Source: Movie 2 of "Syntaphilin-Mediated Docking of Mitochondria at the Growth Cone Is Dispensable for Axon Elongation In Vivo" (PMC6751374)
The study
The authors film mitochondria in single retinal axons growing along the optic tract of living, anaesthetised zebrafish embryos (about 50-55 h after fertilization), and test what the mitochondrial anchoring protein Syntaphilin does there.

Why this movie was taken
It is part of the basic description in wild-type embryos, in which growth cones were classed by their outgrowth behaviour. One eye was removed beforehand so that labelled axons could be viewed in the tract. Left panel: merge of mitoEGFP (green, mitochondria) and TagRFP (red, plasma membrane and actin filaments), showing the distal axon, growth cone and filopodia. Right panel: mitoEGFP alone (white). Labelling is mosaic. Each frame is a confocal maximal projection, lateral view, anterior to the left, taken every 1 min for 48 min; clock in hours:minutes. Scale bar 5 µm.

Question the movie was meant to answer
Where are mitochondria in the growth cone and distal axon over time, and how does their position relate to what the growth cone does?

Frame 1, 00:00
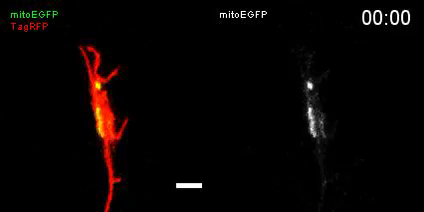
A retinal ganglion cell is extending its axon along the optic tract toward the tectum, led by a growth cone that senses the path and drives advance. In growth cones generally, actin-rich filopodia probe the surroundings and pull on adhesions, while microtubules from the axon shaft invade the central domain and carry organelles. Mitochondria ride these tracks on kinesin and dynein and can be held by anchors such as syntaphilin; where they stop, they can supply ATP and buffer calcium. The movie asks whether their placement follows, precedes or is independent of the growth cone's advances and pauses.

At the start, this growth cone is elongated, about 12 µm long, and polarised: its longest filopodia project from the leading end, with one side filopodium near the rear and a short protrusion on the shaft. Its brightest mitochondria lie inside the growth cone. A compact one sits at the base of the leading filopodia, and an elongated one, or several end to end, lies along one side of the rear half with dimmer signal beside it. The thin axon behind has no comparably bright mitochondrion, and the faint haze in the filopodia is probably diffuse reporter or bleed-through. One frame cannot show whether the cone is advancing or the mitochondria are anchored.

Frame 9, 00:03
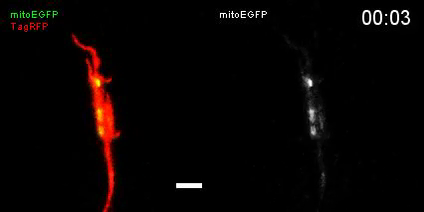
The growth cone is redistributing its protrusions toward one leading filopodium while its body stays in place. Over the first two minutes the curled filopodium unfurls and its tip reaches about 5 µm farther, toward the front and the anterior side; by 00:03 the tip has drawn back about 1 µm but its base has thickened. Meanwhile its leading neighbour and both side filopodia shorten, and the small shaft protrusion disappears. Net actin assembly at the favoured tip, with retrograde flow and disassembly winning elsewhere, would produce this. The thickening could be cytoplasm or microtubules entering, an early step toward advance, but neither is resolved here.

The mitochondria do not follow the filopodium: the front one stays at the filopodial base, within about half a micrometre. The elongated rear signal resolves into two bodies by 00:01 and remains so, through either fission or slight separation of abutting mitochondria. A faint mitoEGFP patch in the shaft, near where the small protrusion stood, shows no steady movement, so an arriving mitochondrion is not demonstrated. Probing therefore does not require mitochondria to shift forward first.

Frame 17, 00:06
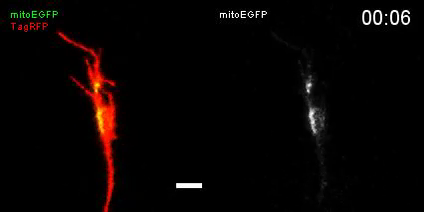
The growth cone is still exploring, now on several fronts, without advancing. Its leading filopodium first collapses by about 2.5 µm, then regrows more than 4 µm within the next minute, toward the anterior side. A new anterior filopodium sprouts behind the front mitochondrion by 00:05 and reaches roughly 5 µm by 00:06, while the opposite side filopodium lengthens and the rear one shrinks to a stub. Such fast reversals fit a shifting balance between actin assembly at the tips and retrograde flow. The front half also thins, leaving a thin strand and a gap beside it, probably as peripheral membrane withdraws.

The mitochondria stay put meanwhile. The rear pair is one continuous signal again from 00:04, so separable abutting organelles, or fission with rapid refusion, fit better than lasting fission. The front one shifts back about half a micrometre and becomes two small spots, through division or a change in shape. The shaft patch fades without approaching, so arrival is unsupported. The new filopodium arose between the two brightest mitochondrial sites, without a bright mitochondrion moving into it.

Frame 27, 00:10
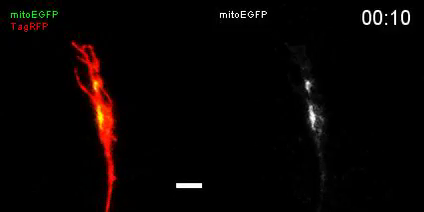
The growth cone is still pausing and probing, now biasing its filopodia toward the anterior side and forward. The leading filopodium shortens by about 1 µm and its anterior neighbour grows until the two meet or overlap by 00:08. By 00:09 the leading filopodium appears to hook over, while the farthest tip lies in line with the neighbour, so the two may have adhered briefly or merely crossed in projection, and which one carries that tip is uncertain. The farthest tip then falls back about 2 µm in the last minute, leaving a loop and a separate short tip beside it. The anterior filopodium behind the front mitochondrion halves in length by 00:07, then regrows to about 6 µm by 00:10, curving forward; the opposite side filopodium is gone by 00:08. Actin turnover is probably remodelling the cone without enough traction or microtubule entry to advance it.

The mitochondria hold position. The front one becomes a single compact body from 00:07 and is slightly elongated again by 00:10, favouring a shape change over lasting division at 00:06. Nearby filopodia grow and shrink while it stays still, so its position alone does not set their behaviour. Anchoring is possible but untested here.

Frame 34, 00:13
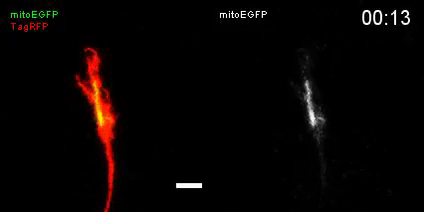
The growth cone is drawing in its leading protrusions while its mitochondria become more linear, still without net advance. The leading filopodium loses about 2 µm by 00:11, and the front collapses to a blunter end with one thin filopodium hooked anteriorly. The anterior filopodium holds its length until 00:12, then shortens by more than 1 µm while its base looks broader. Retrograde flow probably outpaces actin assembly at these tips.

The mitochondria, almost static until now, rearrange inside the cone. The front one thins and dims by 00:12, as the rear one's leading end extends forward by nearly 1 µm; by 00:13 they form one continuous line about 8.5 µm long. They could have fused or simply come end to end along a shared microtubule bundle, which this resolution cannot separate. A short, dim mitoEGFP strand also crosses the cone from the rear end. The line reaches no farther forward than the front mitochondrion did, so this is redistribution within the cone, during filopodial retraction rather than advance.

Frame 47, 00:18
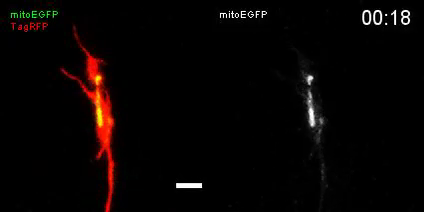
The growth cone has switched from withdrawing protrusions to sending them out again, but its body has not advanced. Between 00:14 and 00:16 its leading filopodium extends by nearly 4 µm; it then retracts by more than 1 µm and regrows about 2.5 µm by 00:18. The anterior filopodium lengthens by 3-4 µm over the same two minutes and then holds. A spike opposite the leading filopodium peaks at 00:16 and shrinks, and a backward-pointing protrusion 2-3 µm long appears at the cone-shaft junction in the last minute. Local actin assembly has probably overtaken retrograde flow at the favoured tips.

The mitochondrial line breaks at 00:14, is nearly continuous again by 00:16, and by 00:18 ends in a compact front body with a gap behind it. That favours abutting organelles or brief fusion over a lasting merger. The front body moves forward nearly 1 µm, mostly by 00:16, alongside filopodial growth, yet stays behind the filopodial base; the rear end barely moves. The dim strand that crossed the cone resolves from 00:14 into a small separate spot at the posterior margin, so the cone now has a second mitochondrial site. Filopodia still outrun the mitochondria, and the new rear protrusion contains no bright one.

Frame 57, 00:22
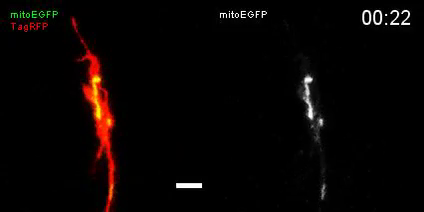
The growth cone is still probing without clear advance, but a mitochondrion is now moving in the axon shaft while those in the cone stay mostly in place. It first appears just behind the cone-shaft junction at 00:19, moves 4-5 µm toward the cell body in each of the next two minutes, then shifts forward about 2 µm by 00:22. Its net speed, about 0.08 µm/s, is near the low end of kinesin and dynein transport (about 0.1-1 µm/s; PMC3823856), so dynein runs broken by pauses, then a switch toward kinesin, would fit. It may have left the cone, or arrived from the axon and reversed between frames; the cone's summed mitoEGFP does not fall as it appears, though the expected loss is close to frame-to-frame scatter.

In the cone, the front mitochondrion barely moves, while the rear end of the elongated signal draws forward about 1.5 µm and the gap between them closes by 00:22. The mitochondrion on the posterior side brightens into a compact spot.

The leading filopodium surges by at least 4 µm by 00:19, reaching the edge of the field, then loses roughly 3 µm; a side branch appears near its base by 00:20. The anterior filopodium shortens steadily into a broad lobe, probably as actin withdraws. A bright front mitochondrion thus coexists with both outgrowth and withdrawal.

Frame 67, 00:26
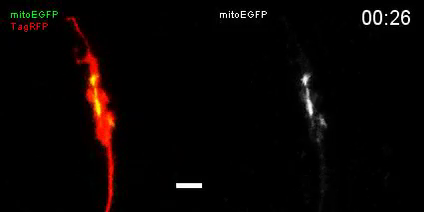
The growth cone is still pausing, now with a steadier leading filopodium and withdrawal at its rear. The leading filopodium keeps nearly the same length, its tip bending anteriorly from 00:25, while its side branch persists and forks. The protrusion at the cone-shaft junction lengthens slightly by 00:23, then is gone by 00:26. The anterior lobe rounds up and the gap beside the front mitochondrion fills in, so the cone is blunter and more compact, probably as membrane and cytoplasm from withdrawn protrusions are reabsorbed.

The shaft mitochondrion creeps forward by about 1.5 µm until 00:24, then is missing at 00:25. It probably resumed transport toward the cell body and left the field, which needs at least 7 µm in a minute, faster than before but within motor speeds measured elsewhere (PMC3823856). Entry into the cone is less likely, because no new bright mitochondrion appears there and the cone's summed mitoEGFP does not rise. The cone's own mitochondria hold their positions, their line continuous until 00:25 and narrowed between front and rear by 00:26, supporting abutting organelles or transient contact. Mobile and stationary mitochondria thus coexist in this axon without cone advance.

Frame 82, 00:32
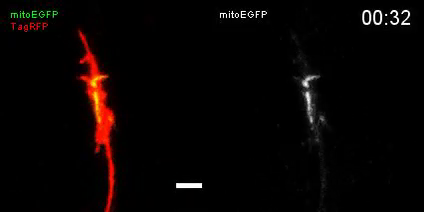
The growth cone is still pausing, but its front mitochondrion now reaches into a side protrusion for the first time. The mitochondrion sends a short arm toward the posterior side by 00:28. The arm thins by 00:29, shortens by 00:30, and by 00:32 extends about 2.5 µm along a short protrusion. It is far brighter than the mitoEGFP haze in the leading filopodium, so bleed-through alone is unlikely. A microtubule entering the protrusion, with motor pulling, probably stretches it while its body stays put. An opposing anterior spike, visible by 00:30, holds little mitoEGFP, so spikes form with or without a mitochondrion inside.

The rear mitochondrion stretches nearly 3 µm toward the shaft at 00:27, thinning as it goes, then recoils within a minute to a net gain of just over 1 µm, as a brief motor pull would produce; a gap separates it from the front one again. A backward spike sprouts beside the posterior-side mitochondrion at 00:27; the mitochondrion stretches into it by 00:29, then dims as the spike withdraws.

The leading filopodium loses 2-3 µm by 00:29 and ends thicker, while its side branch shortens. A backward-pointing spike appears at the cone-shaft junction by 00:32. Mitochondria thus reshape locally without cone advance.

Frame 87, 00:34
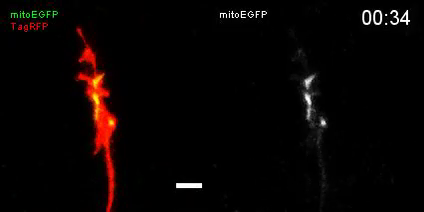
The growth cone still makes no clear advance; it is thinning its link to the leading filopodium while its mitochondria compact. By 00:33 the filopodium's base narrows to a strand, while its tip holds and the membrane around its side branch spreads. Cytoplasm has probably withdrawn from the base while the distal part stays adherent. Faint mitoEGFP haze brightens in that swelling, as expected if it tracks cytoplasmic volume rather than a mitochondrion.

The front mitochondrion's arm swings forward by 00:33, then shortens by nearly 1 µm together with its protrusion, becoming a wedge. Its entry was therefore brief and did not stabilise the protrusion. The rear mitochondrion thickens in front and thins behind, its rear end drawing in. The posterior-side mitochondrion condenses into a bright spot within a flank bulge, probably by rounding or coming end-on.

The anterior spike gains about 1.5 µm, then loses it, while a short posterior protrusion grows between the front and rear mitochondria, without a bright one inside.

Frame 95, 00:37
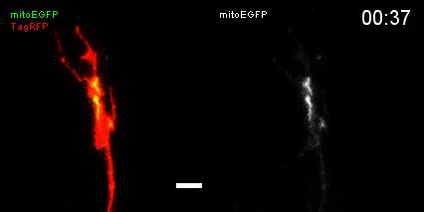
The growth cone has switched from compaction to rapid probing along both flanks, though its body still does not advance. The anterior spike curls by 00:35, straightens and gains about 4 µm by 00:36, then adds about 6 µm in the next minute, bending forward until its tip is nearly level with the leading filopodium's. From the posterior flank bulge, which first sharpens to a point, a filopodium about 6 µm long shoots forward between 00:36 and 00:37. Fast actin assembly at these tips probably drives both. Meanwhile, the rear spike and the short posterior protrusions near the front withdraw. The leading filopodium holds its length, but its base thickens only slightly and briefly at 00:36 and stays a thin strand, so its broad cytoplasmic link to the cone has not been restored.

The front mitochondrion loses its side arm and realigns with the cone axis by 00:37, narrowing its gap to the stationary rear one. The posterior-side mitochondrion stretches and dims before the new filopodium appears, but remains at its base. In other axons, stationary mitochondria mark sites where filopodia and branches develop (PMC8899016), so it could support that outgrowth locally; yet the anterior filopodium grew farther with only faint mitoEGFP inside, so extension does not require a bright mitochondrion to enter.

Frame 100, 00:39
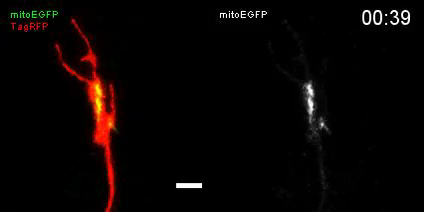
The growth cone is letting its side probes withdraw again while it favours the leading filopodium, still without advancing. The posterior-flank filopodium gains about 3 µm by 00:38, then gives back most of that gain by 00:39, remaining about 6 µm long. The anterior filopodium shortens by about 1.5 µm per minute even as its shaft thickens, while the leading filopodium gains about 1.5 µm, mostly in the last minute. Independent balances of actin assembly and retrograde flow at each tip would explain this. The cone's rear margin draws forward by about 1 µm, but its front does not, so the cone is compacting.

The front and rear mitochondria rejoin into one line by 00:38, and its leading end slips back about 1 µm as the leading filopodium grows. The posterior-side mitochondrion keeps its compact body but extends a tail about 1.5 µm rearward into a fine spike, probably pulled along a microtubule. It stayed at the flank filopodium's base through both growth and shortening, so its presence there did not fix that protrusion's length.

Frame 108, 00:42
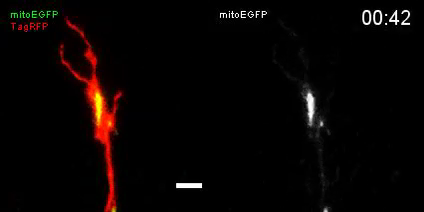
The growth cone is still pausing, with its mitochondria drawing back from the leading edge while its filopodia keep probing. The front-rear line slides and compacts: its leading end withdraws about 1.5 µm, mostly after 00:40, and its rear end shifts back less than 1 µm, leaving one bright, continuous body. The cone's front keeps its position but narrows by about half a micrometre, so the mitochondria move within the cone, probably through dynein pulling, drag from retrograde flow, or withdrawal of cytoplasm from the front. The leading filopodium meanwhile gains at least 3 µm by 00:41 and loses it by 00:42, as its side branch is absorbed. The anterior filopodium bends forward with little net growth.

The posterior-flank filopodium swings outward, then shortens by about 2 µm. The mitochondrion at its base remains compact while its tail dims.

At the cell-body end of the field, a mitochondrion edges in from 00:40. By 00:42 it lies beside the shaft, where a second strip of membrane is appearing, so it may belong to a branch, a loop or another axon rather than to this cone's supply.

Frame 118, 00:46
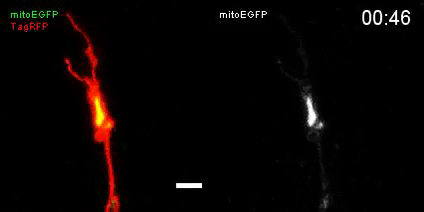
The growth cone is withdrawing its posterior-flank filopodium and keeping its forward probes, still without advancing. That filopodium shortens by 00:43 and is gone by 00:44, leaving a rounded lobe; retrograde flow and actin disassembly probably drew its membrane back. The leading filopodium gains about 2 µm by 00:44 and returns most of it by 00:46. The anterior one loses about 2 µm, regrows over two minutes, then shortens by about 3 µm by 00:46.

The mitochondria gather at the back of the cone. The main body's leading end slips back another micrometre by 00:44, then holds; with its rear fixed, it broadens into a wedge. The posterior-side mitochondrion loses its tail and comes to abut this wedge, through contact, fusion or overlap in projection. It remained as its filopodium disappeared, so its presence did not preserve that protrusion.

Beside the shaft, a second membrane process enters the field at 00:43-00:44, fades at 00:45 and returns broader at 00:46. The mitochondrion at the edge travels in it, moving forward about 1.5 µm, mostly in the last minute. It is probably part of a branch, a loop or the tip of a following labelled axon, so it is not evidence of delivery to this cone.

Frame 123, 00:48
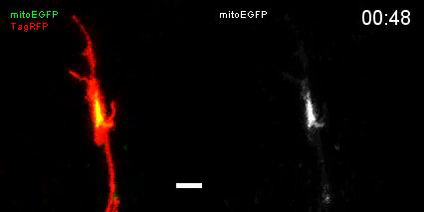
The growth cone re-launches a posterior-flank filopodium, still without advancing. Between 00:47 and 00:48 a filopodium of about 4-5 µm grows from the flank lobe and curls forward, probably by rapid actin assembly. Meanwhile, the anterior filopodium loses about 2 µm and the leading one about 1 µm, mostly by 00:47.

The posterior-side mitochondrion forms an outward-pointing wedge by 00:47, just before the filopodium appears, then thins into an arm reaching its base. Microtubule-based pulling could produce this, but timing alone does not show that it triggers outgrowth. The main mitochondrial body keeps its rear in place while a dim forward extension gains about 1 µm.

The mitochondrion beside the shaft moves on by another micrometre with its process. At roughly 0.4 µm per minute it is far slower than motor transport, about 6 µm per minute or more, and within the range of axon elongation (PMC3823856), which fits a growing tip or branch carrying its own mitochondrion forward.

Across 48 minutes, mitochondria persist in this paused cone while filopodia grow and collapse around them. Their presence is therefore insufficient for advance here; whether advance needs them remains untested.

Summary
A retinal axon explores through actin-based filopodia, while microtubules, not labelled here, probably carry and hold mitochondria in its growth cone. Across 48 minutes this cone pauses: its body stays in place while its protrusions turn over within minutes. By contrast, an elongating cone in the same set travels about 15 µm in 48 minutes. The leading filopodium shortens by 00:13, surges by 00:19, and is still long at 00:26, 00:39 and 00:48, ending about 6 µm ahead of its starting tip. Its base narrows from about 1.7 µm to a strand of about 0.6 µm at 00:33-00:34 and stays thin, so cytoplasm has probably withdrawn from the front. Flank filopodia grow rapidly at 00:36-00:37, and a posterior one disappears by 00:44 and regrows by 00:48.

The brightest mitochondria remain inside the cone. They form a line at 00:13, separate and rejoin repeatedly, and send a brief arm into a side protrusion at 00:32. From 00:37 to 00:44 their leading end draws back almost 4 µm, gathering them toward the rear with little change in the cone's total mitoEGFP. A shaft mitochondrion instead moves 4-5 µm per minute toward the cell body at 00:19-00:21, turns forward, then disappears from view at 00:25. Thus mobile and persistent mitochondria coexist, while filopodia change independently at each tip.

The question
Partly answered. Mitochondria occupy the cone's central axis, from its rear to the base of the leading filopodia, with a smaller one on the posterior side from 00:14 (00:00, 00:26, 00:39); the distal shaft usually has none comparably bright. They persist through the pause, so their presence is not sufficient for advance here. Nor do filopodia need one inside: the long anterior and leading filopodia at 00:39 contain only faint haze. The line's retreat by 00:48 accompanies slight narrowing of the cone's front, after its link to the leading filopodium had already thinned, but no retraction of the whole cone. Because the cone never clearly advances, this movie cannot show whether mitochondria lead, follow or are needed for advance, or whether syntaphilin anchors them.

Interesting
1. Protrusions arise three times at the flank where the posterior-side mitochondrion sits (00:27, 00:37, 00:48), the last just after it points outward. In other axons, stationary mitochondria mark sites of filopodia and branches (PMC8899016); a microtubule entering the flank might also guide both. Confidence is low: the mitochondrion also stayed there during withdrawal, and filopodia arose elsewhere without one. Imaging EB3 comets with mitochondria, then locally disrupting microtubules, would test this.

2. The central mitochondria repeatedly split and rejoin (00:13, 00:18, 00:23, 00:38). They may share matrix through fusion, or merely abut along one microtubule bundle. The pattern is clear, its cause is not. Photoactivating matrix GFP in one would show whether contents mix.

3. From about 00:42 a second process lies beside the proximal shaft and carries its own mitochondrion forward about 2 µm in 6 minutes, too slow for motor transport but fitting axon growth (PMC3823856). It could be a following labelled axon, a branch or a loop, so that mitochondrion probably does not supply this cone. That it is separate from the shaft is fairly clear; its identity is uncertain at the field's edge. A wider field, longer recording and differently coloured single axons would decide.

